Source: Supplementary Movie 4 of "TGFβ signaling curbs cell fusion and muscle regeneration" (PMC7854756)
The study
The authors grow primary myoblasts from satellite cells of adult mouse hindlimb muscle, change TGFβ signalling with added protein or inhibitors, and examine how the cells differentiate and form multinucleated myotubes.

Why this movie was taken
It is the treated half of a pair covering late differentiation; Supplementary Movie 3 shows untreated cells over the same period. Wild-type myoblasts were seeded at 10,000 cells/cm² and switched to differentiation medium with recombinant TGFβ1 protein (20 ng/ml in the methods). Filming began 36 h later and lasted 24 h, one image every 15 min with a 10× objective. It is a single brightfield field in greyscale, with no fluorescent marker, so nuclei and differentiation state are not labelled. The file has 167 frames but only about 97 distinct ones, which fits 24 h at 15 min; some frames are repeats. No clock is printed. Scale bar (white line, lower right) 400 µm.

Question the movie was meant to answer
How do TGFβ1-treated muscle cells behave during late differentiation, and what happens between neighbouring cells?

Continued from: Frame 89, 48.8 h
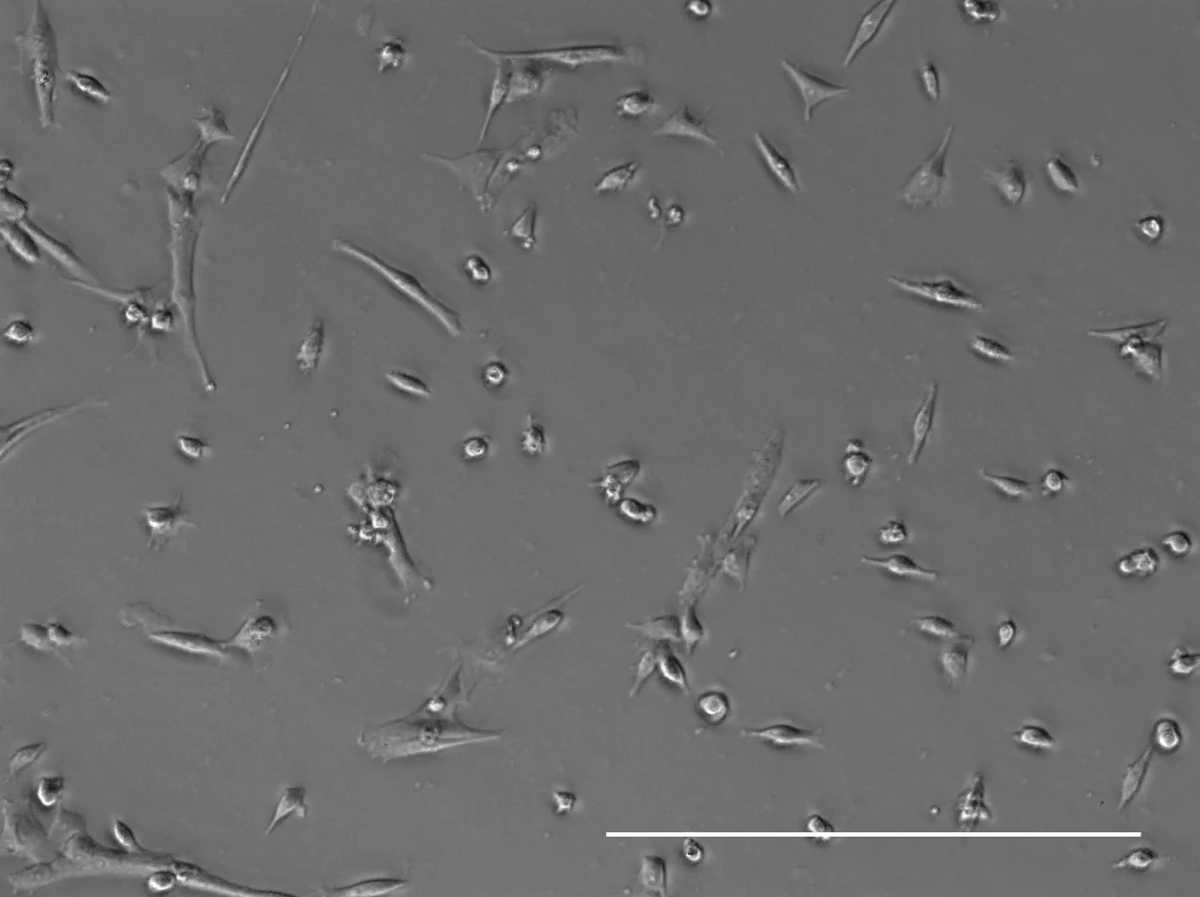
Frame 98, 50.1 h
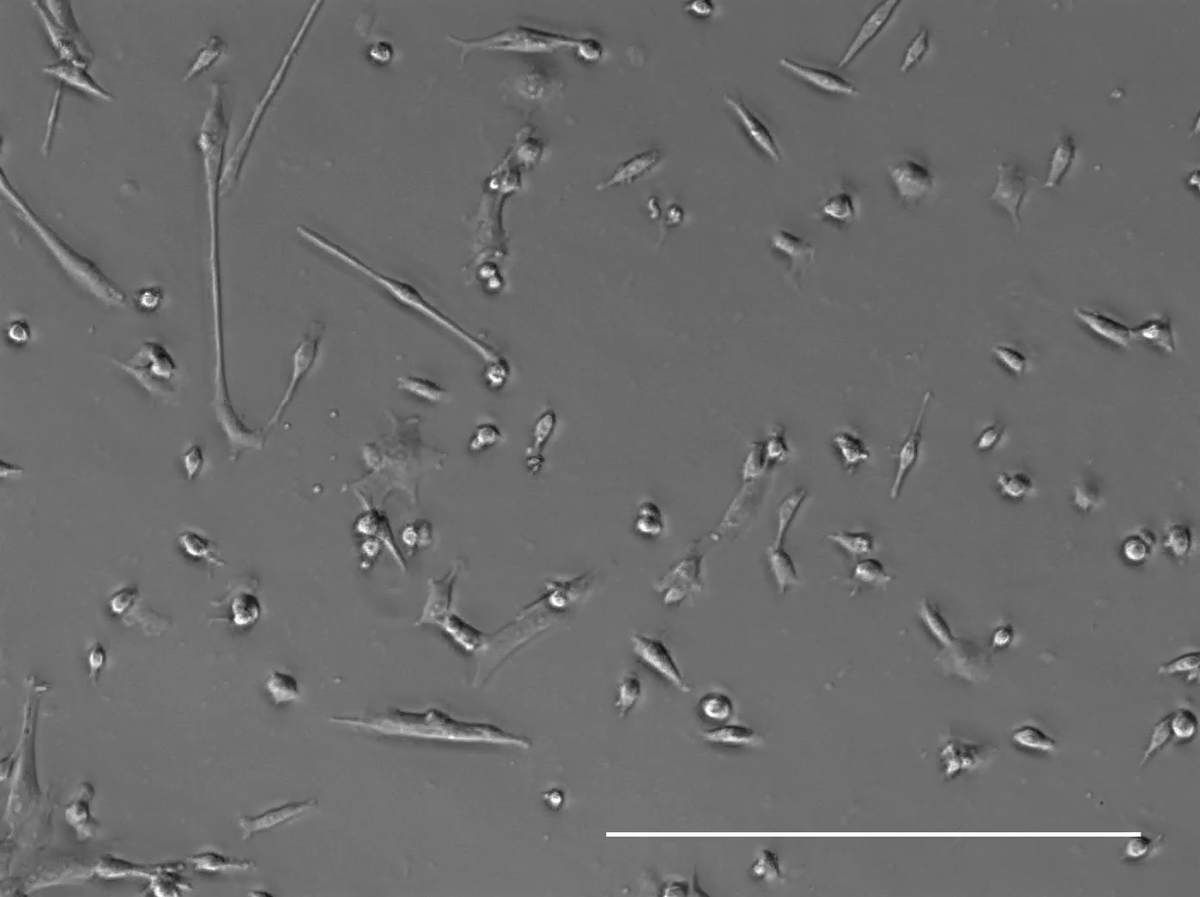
The TGFβ1-treated cells keep exchanging contacts, but several now also elongate strikingly. The upper-left column slims down largely by shedding cells: between 49.5 and 49.8 h a cell leaves its flank and another probably leaves its tip, and the round cells at its base are clear of it by 50.0 h. By 50.1 h it is a dumbbell of about 265 µm whose thin shaft shows no obvious joint, making the shaft the new best fusion candidate. Its upper head still carries a small rounded body that has sat there since 49.1 h, so that end may be a separate cell. Traction on one cell, or tightly apposed cells pulled thin, would give the same smooth shaft without membrane or nuclear labels to tell.

The isolated spindle left of centre stretches from about 120 to 180 µm and reaches a round neighbour, with their outlines still distinct. The flat cell near the bottom loses the cell above it by 49.7 h, then draws its parallel bands into a spindle of about 150 µm by 50.0 h, probably by retracting its broad edges while its ends pull outward.

Elsewhere adhesion still fails: the lower-left pair joined by a neck bunches together, then separates by 49.7 h, so the neck was not stable fusion.

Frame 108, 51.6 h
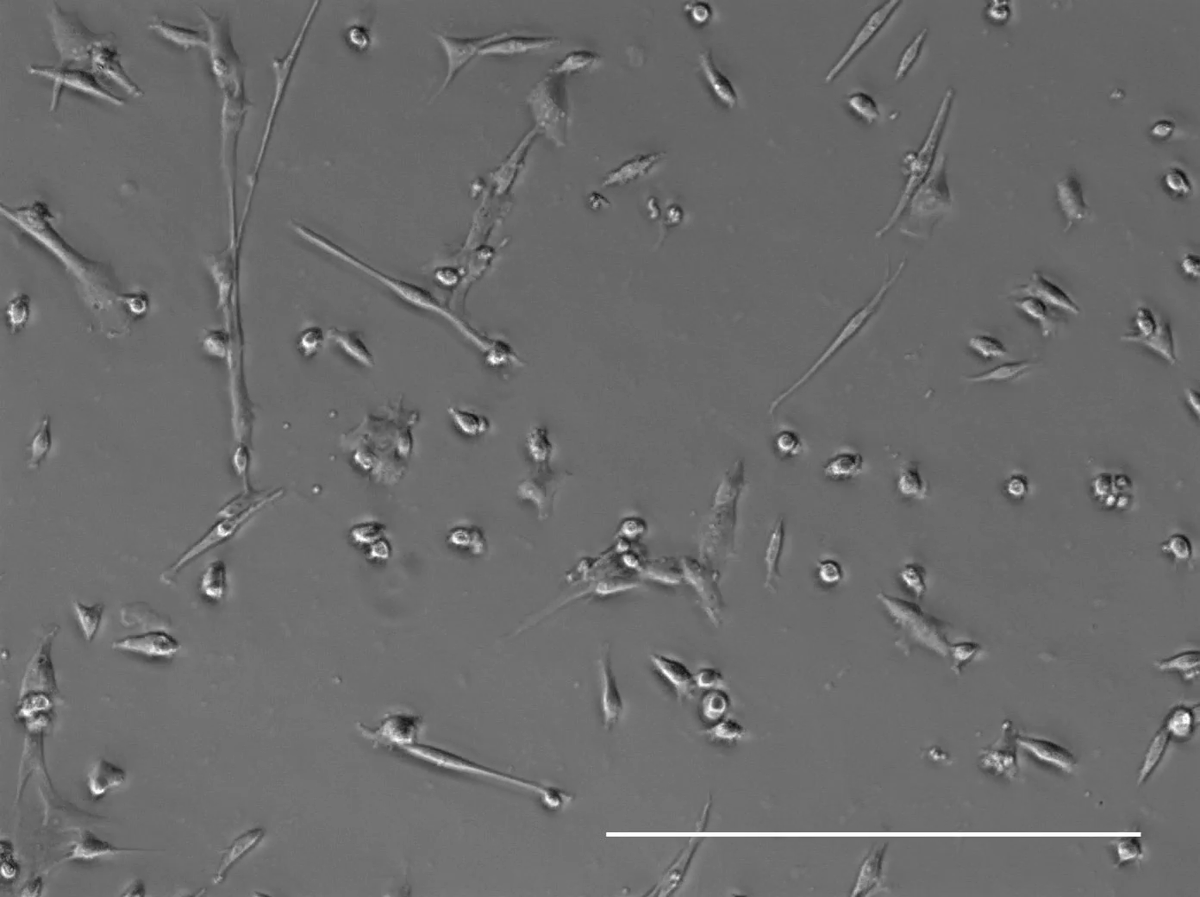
The TGFβ1-treated cells extend and link into longer assemblies, but elongation still doesn't depend on fusion. The clearest case, right of centre, is one compact cell of about 45 µm at 50.8 h that becomes a thin spindle of about 155 µm by 51.6 h without visibly merging with a partner, probably through cytoskeletal remodelling and opposing traction at its ends.

The upper-left dumbbell weakens as a fusion candidate. By 50.8 h its lower end meets spindle cells and a round cell sits on its flank; from 51.1 h bulges appear along its shaft, which now lies beside the neighbouring long cell. This looks like cells adhering to and possibly crawling along it, though its core could still be fused.

Near the bottom, the spindle I read as one cell narrowing spreads at one end, then resolves by 51.3 h into a flat cell and a thin one, so it was probably two closely apposed cells. The central cells form a chain by 50.8 h and bunch up by 51.6 h, with distinct outlines throughout.

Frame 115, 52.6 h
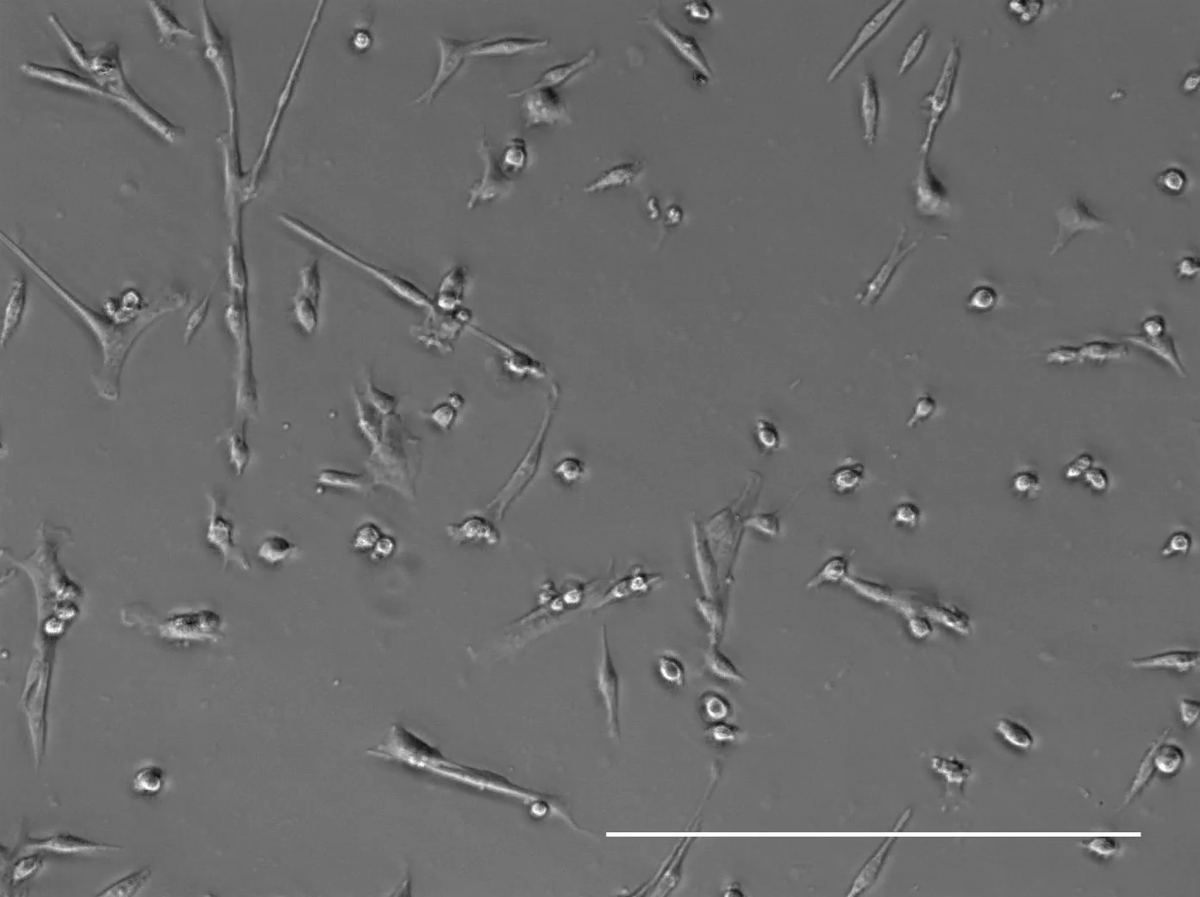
Cells under TGFβ1 stretch and recoil within minutes to hours, so their length still reports traction and adhesion more than commitment to a myotube. The spindle right of centre, which had elongated alone, holds about 155 µm until 52.3 h, then shortens to about 70 µm by 52.6 h, probably because its lower end let go under actomyosin tension.

The upper-left column sheds its lower spindles between 51.9 and 52.0 h and a small spindle from its flank between 52.3 and 52.6 h, the latter still tied by a fine thread, confirming that those cells were only adhering. Its shaft persists, and at 52.6 h a bulge lies flush where a round cell sat on its side until 52.3 h. That could be fusion, but a cell flattening against the shaft would look the same.

Near the centre, a granular chain leaves the upper cells and lands on the long spindle by 52.3–52.6 h, while the central bunch loses the flat cell beside it. Near the bottom, the long body resolves into parallel strands, strengthening the view that it contains apposed cells.

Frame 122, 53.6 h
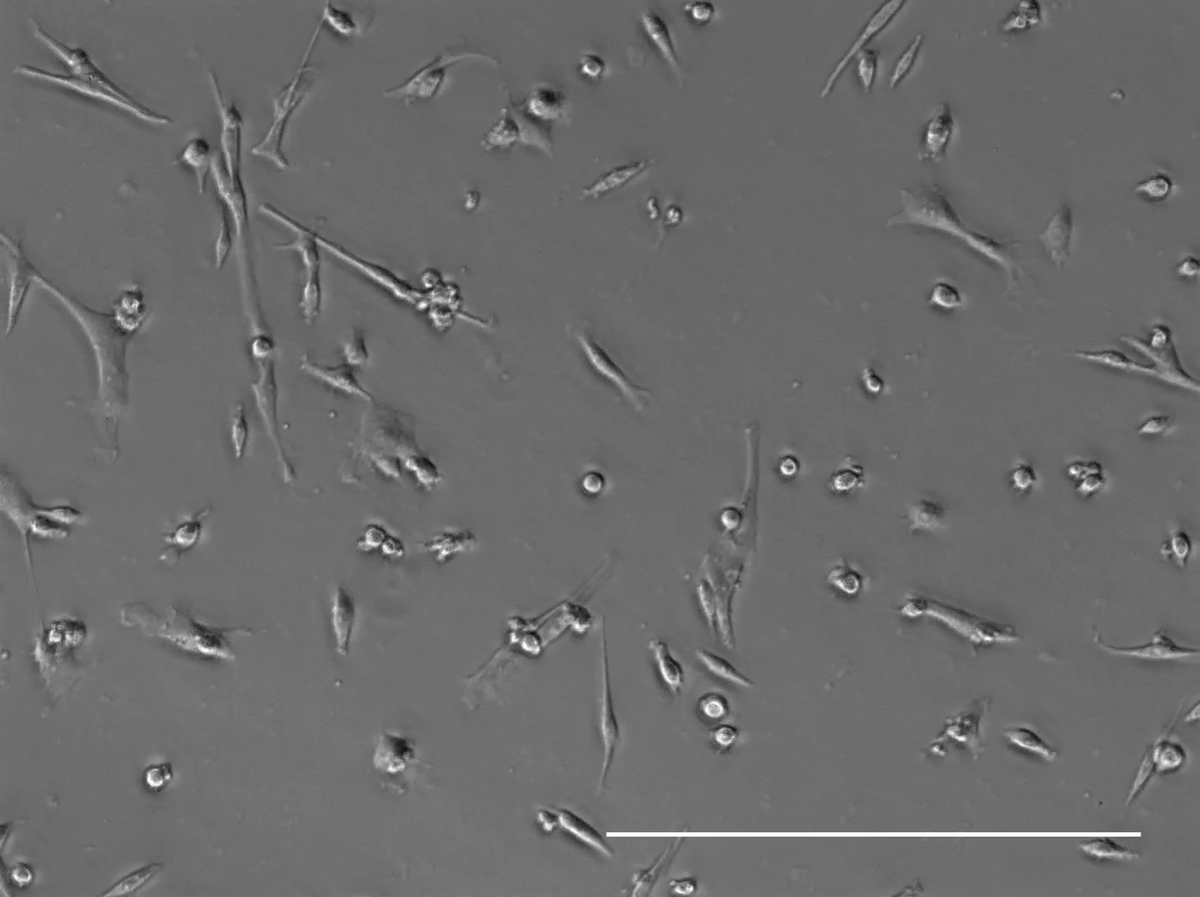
Failed adhesion now takes apart several of the longest TGFβ1-treated assemblies, and it settles two fusion candidates fairly well. The long body near the bottom, already resolving into strands, thins to a narrow bridge between two bodies by 53.3 h. By 53.6 h it is a compact cell and a spindle, with a clear gap between them. It was most likely two apposed cells drawn past each other, since a fused cell would have had to tear. On the upper-left column, a distinct round cell stands again from 52.7 h where the flush bulge had been, so that cell had probably only flattened against the shaft.

At the left edge, the tall group splits after 53.3 h and its halves recoil, leaving only a thread, probably a retraction fibre under tension. The central chain's long spindle detaches by 53.3 h and shortens to about 75 µm, while its granular cells bunch on the straight rod above.

The column also regains a small spindle on its flank by 52.7 h, sheds its thin side arm by 53.3 h and stands clear of its lower spindle by 53.6 h, as cells separate around its top. A smooth shaft persists, so a fused core remains possible but unproven.

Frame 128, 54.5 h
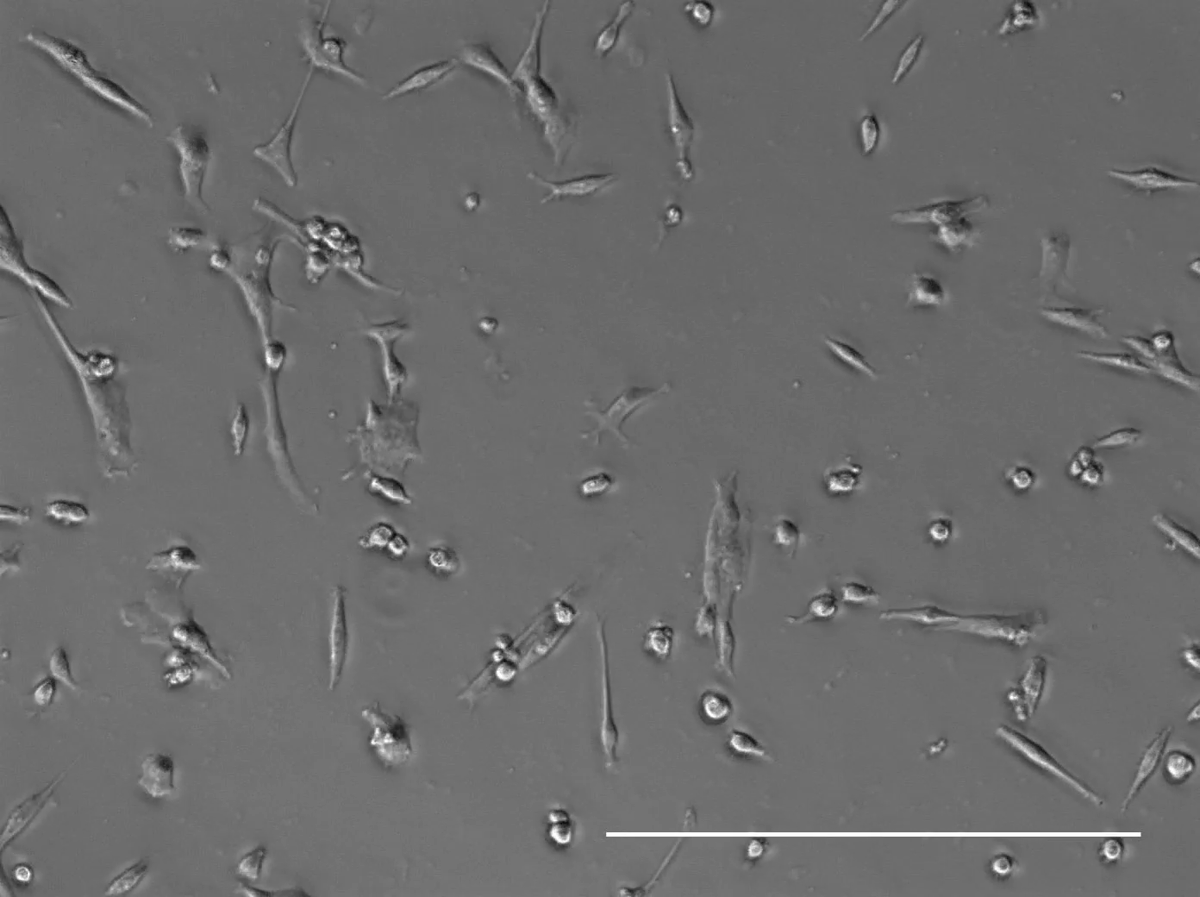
The best fusion candidate in TGFβ1 now looks less like one syncytium. The upper-left column sheds the cells around its top between 54.0 and 54.3 h, and its shaft shows a narrow waist at the round cell. By 54.5 h a broad, branched body lies above that cell and a slim one below, about 200 µm in all. My earlier "smooth shaft" was therefore probably at least two end-to-end cells, although a fused cell with a local constriction could look similar.

The rod beside it shortens by 53.7 h as granular cells bunch along it, again fitting a lost end adhesion. Near the top left, a splayed pair closes into a 115 µm spindle, but a mid-length kink suggests overlapping cells. In the central tall group, a round cell is no longer distinct by 54.5 h; it may have spread over its neighbours or fused.

At lower right, a compact cell of about 40 µm probably elongates alone to 100 µm.

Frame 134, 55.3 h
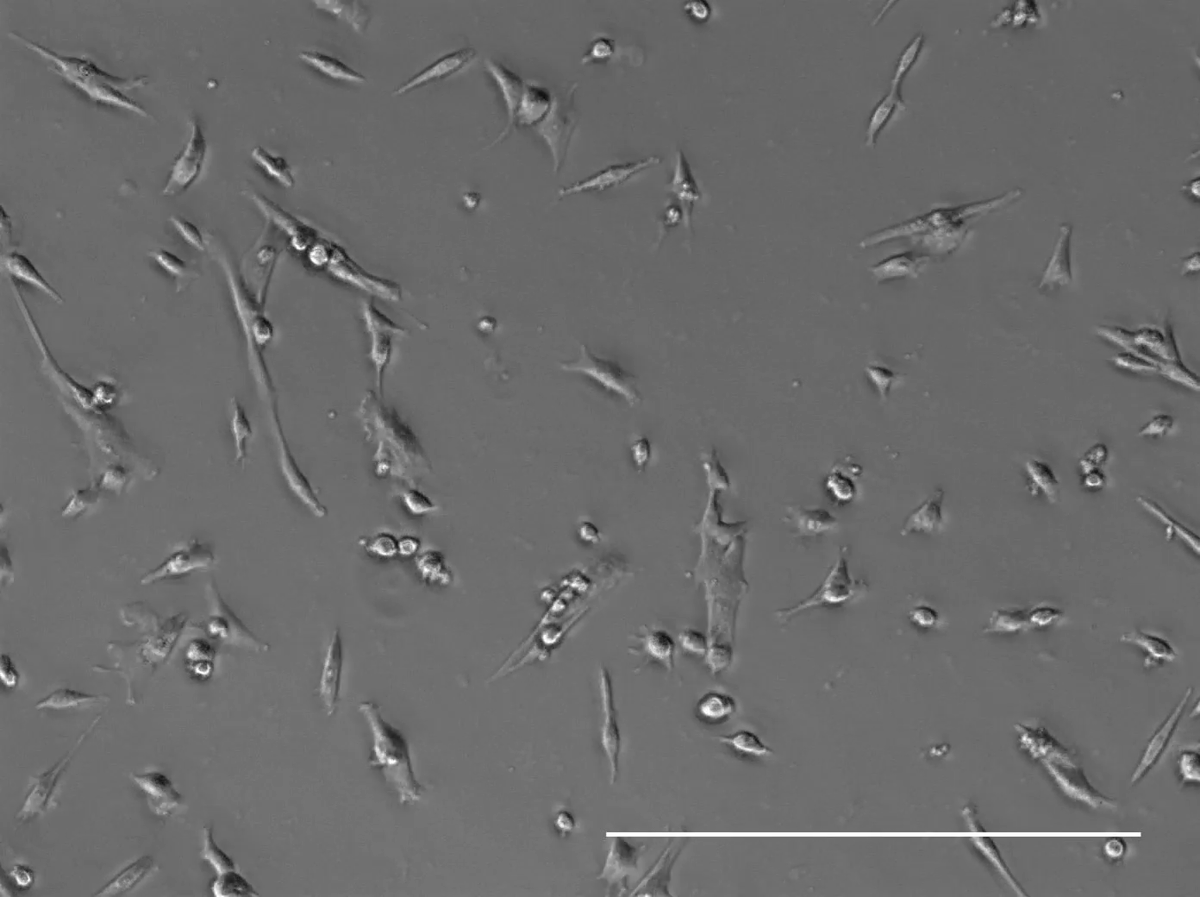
The TGFβ1-treated cells keep swapping partners, but one fusion candidate regains some ground. The upper-left column straightens by 55.3 h into a slender shaft of about 230 µm that passes the round cell, now on its flank, without an obvious joint. My reading of two end-to-end cells with a waist there is therefore less secure; one fused cell or closely overlapping cells would both fit.

Elsewhere, the central tall group again shows a distinct cell at its top and a round one at its base, so adhesion now looks likelier than fusion for the round cell that seemed to vanish. The 120 µm assembly at lower right splits between 55.1 and 55.3 h into a round cell and a compact pair, probably by contractile recoil once their junction failed.

Contact also forms readily: two spindles near the top right join end to end, but a narrow waist still separates their bodies. Nearby, a cell stretches from about 75 to 125 µm while still bordering a separate granular neighbour.

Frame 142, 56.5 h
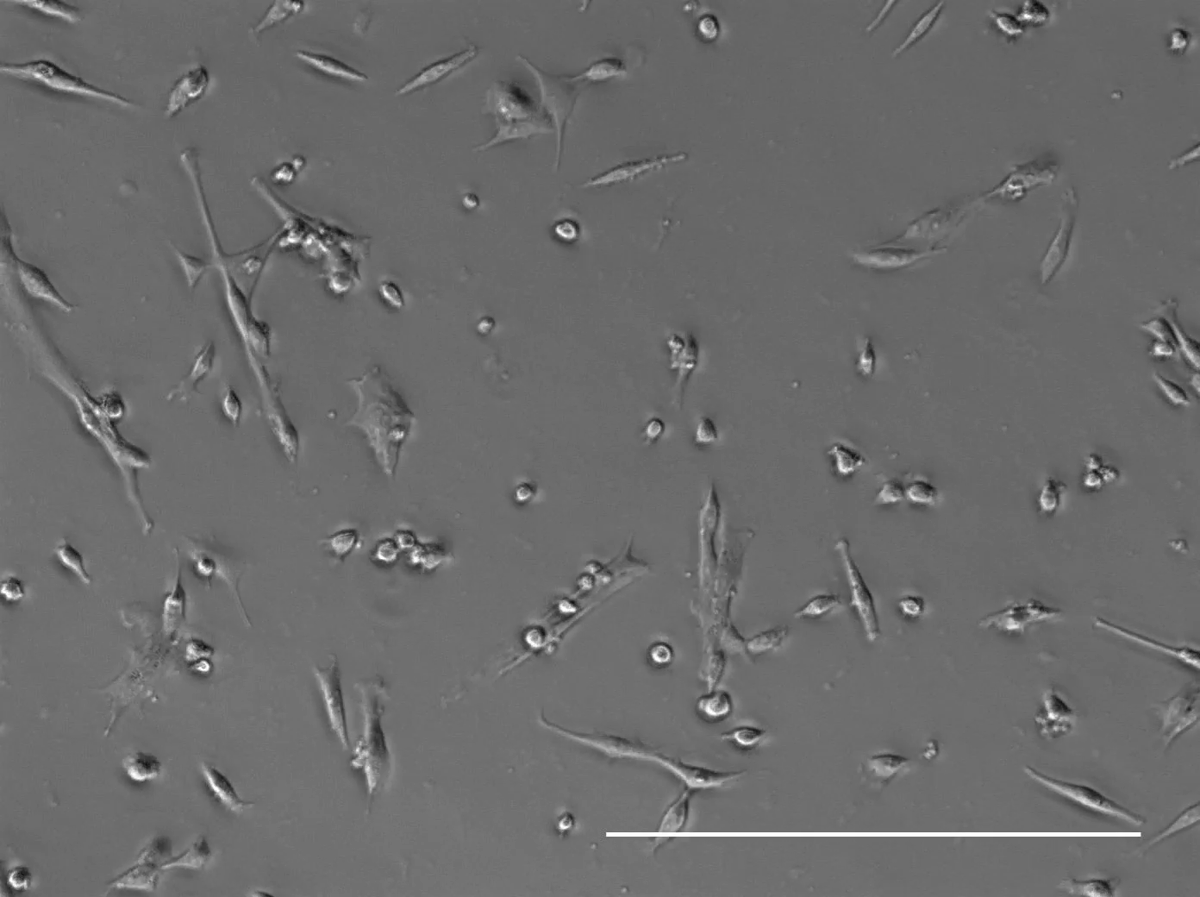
The best fusion candidate in TGFβ1 loses ground again. The upper-left column keeps a slender shaft until 56.4 h, but by 56.5 h it shows several bodies strung along about 245 µm, with a triangular cell against its side. Overlapping cells that slide along one another explain this switch between smooth and lumpy better than one stable syncytium, though a fused segment remains possible. The granular rod beside it shortens abruptly between 56.4 and 56.5 h and its cells bunch up, fitting contractile recoil after a lost end adhesion.

The central tall group opens into a spindle lying against a flat cell, supporting adhesion there too. The end-to-end pair near the top right no longer holds, so that joint was probably not fusion.

Contact still forms quickly: near the bottom, a compact cell elongates from 56.1 h and meets a neighbour end to end, making a chain of about 160 µm by 56.5 h. A third cell touches it, but each body remains distinct.

